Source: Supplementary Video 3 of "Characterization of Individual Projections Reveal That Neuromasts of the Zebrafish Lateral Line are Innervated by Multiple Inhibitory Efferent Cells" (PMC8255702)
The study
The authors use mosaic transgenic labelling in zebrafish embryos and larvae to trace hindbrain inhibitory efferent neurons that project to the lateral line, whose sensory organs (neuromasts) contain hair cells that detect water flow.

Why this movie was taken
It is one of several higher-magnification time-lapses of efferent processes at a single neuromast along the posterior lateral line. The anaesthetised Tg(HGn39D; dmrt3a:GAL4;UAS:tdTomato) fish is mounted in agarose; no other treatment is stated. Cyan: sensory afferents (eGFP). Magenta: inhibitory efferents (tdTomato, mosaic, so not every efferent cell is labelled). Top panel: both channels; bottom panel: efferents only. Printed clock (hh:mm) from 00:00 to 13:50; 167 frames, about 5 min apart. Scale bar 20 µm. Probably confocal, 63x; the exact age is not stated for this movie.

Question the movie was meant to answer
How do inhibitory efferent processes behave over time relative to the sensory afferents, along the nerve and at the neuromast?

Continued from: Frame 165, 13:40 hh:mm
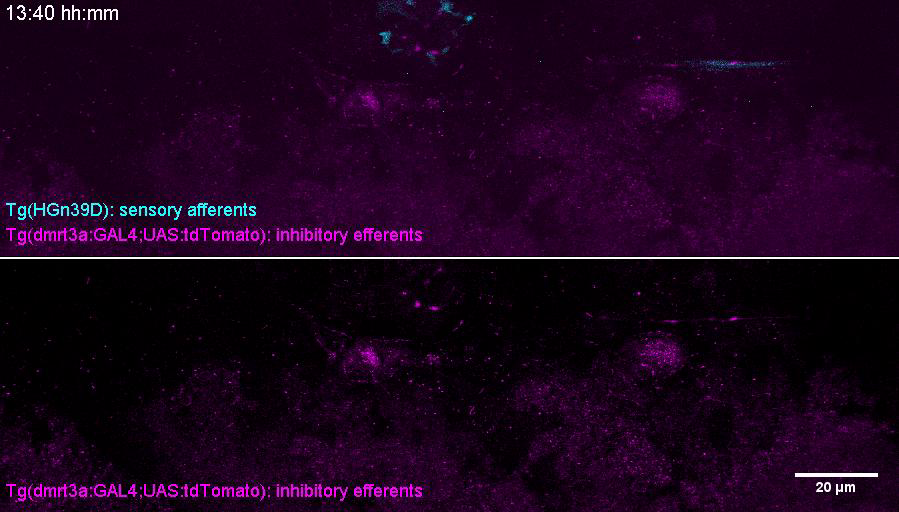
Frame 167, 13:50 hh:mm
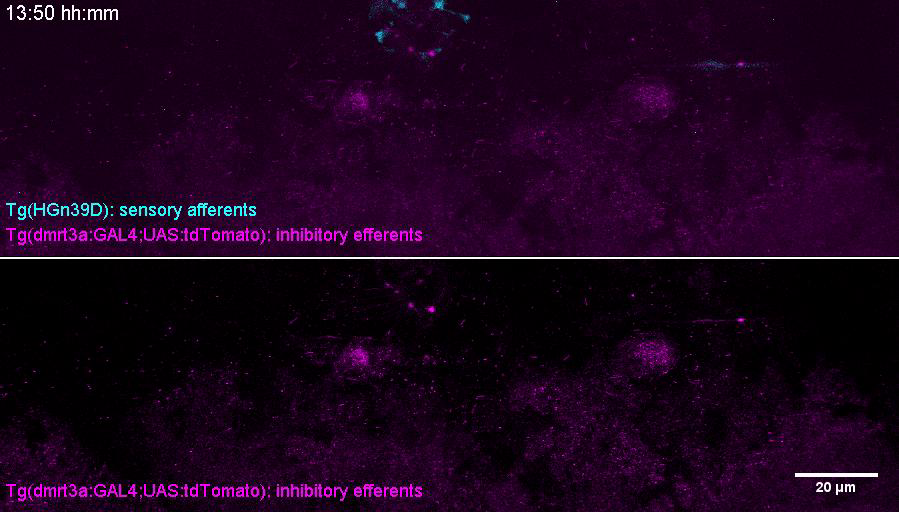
The efferent arbor stays inside the neuromast to the end of the movie, adjusting existing contacts rather than growing deeper. Its two bright tdTomato swellings persist; the tailward one stretches into a short upturned process at 13:45, then rounds up and is the brighter of the pair by 13:50. They lie about 5 µm apart, little different from before. Probably cytoplasm and membrane shift between a small twig and a lasting varicosity, which fits a terminal still settling on hair-cell targets, though synapses cannot be shown. Dimmer swellings above vary too much between frames to call branches gained or lost.

In the tailward nerve, one bead and a thin strand remain. The bead shifts perhaps 2-3 µm tailward relative to the arbor, close to the drift, so transport is possible but unproven.

Overall, the movie supports a labelled axon that follows the afferents, passes this neuromast, then probably innervates it by a delayed side branch while its main shaft continues.

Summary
The posterior lateral line nerve carries afferents, which report water flow from hair cells, and efferents from the hindbrain that, from other work, dampen those cells. Here the afferent bundle and neuromast loops already exist at 00:00, and a tdTomato-labelled efferent arrives later, probably using the afferents or their glia as its track. Its growth cone advances at about 40 µm per hour, slows and forks from 01:05, and reaches the neuromast branch point by 02:00. Its bulk then parks at the neuromast foot. A dim front shows about 30 µm beyond at 03:00, retreats to about 13 µm by 04:00, then growth resumes tailward; the tip leaves the field near 06:20. The strand then smooths, while the foot swelling brightens again from about 07:35. From 09:00 a process shoots up the afferent stalk, reaching its full 11-12 µm by about 09:15 and filling until 10:10. It becomes three-pronged by 11:20 and by 12:45 has gained low and upper tailward arms, with swellings that brighten and dim to 13:50. This is probably delayed side-branching followed by growth and refinement of a terminal. Later fading of the nerve reflects focus shift, not degeneration.

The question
The movie answers the question partly. Along the nerve the answer is fairly clear: the labelled efferent process extends within an existing afferent bundle, with surges, pauses, one retraction and changing swellings (00:00-06:20). At the neuromast, it parks at the foot (02:00-04:20), retreats and then continues past (03:00-05:25), and a process later climbs the afferent stalk (09:00-10:10) and branches among the loops (10:30-13:50). Whether this process is a side branch of the first axon or a second efferent is unresolved, because strands overlap and faint efferents may already lie in the nerve at 00:00; other work finds that one neuromast can be innervated by more than one inhibitory efferent (PMC13061224). Two companion movies favour a side branch: there, twigs appear at the neuromast around the time the growth cone passes, on the same continuous axon. Mosaic labelling hides other efferents, late focus loss hides the stalk, and without hair-cell or synaptic markers contact and synapse formation cannot be judged.

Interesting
First, the axon bypasses the neuromast, with a retraction on the way, and innervation follows hours later beside the foot where its growth cone had paused. The pause may mark a future branch site. I am moderately confident of the sequence, less of the cause. The companion axons branch sooner, so the delay is not fixed. Single-cell labelling across many neuromasts, with hair cells ablated before or after passage, would test for local cues.

Second, the foot swelling brightens from about 07:35, dims as the process shoots up (09:05-09:25), gathers again near 09:50 and then fades. It may be a local store feeding the branch, but the exchange is not one-way. This is tentative, since a swelling also formed away from any visible neuromast. Photoconverting cytoplasm there, or imaging membrane, mitochondria and microtubules, would show whether its contents enter the branch.

Third, the arbor's arms dim and relight at nearly the same places: the headward arm fades after 11:25, is back at 11:50 and again at 12:45-13:05, while the original bright tip dims and a newer swelling takes over. Thin twigs may persist while their contents move, so a fading arm need not be a lost one. Confidence is low because focus shifts. Volumetric imaging with membrane, presynaptic and hair-cell markers, with and without hair cells, would test this.

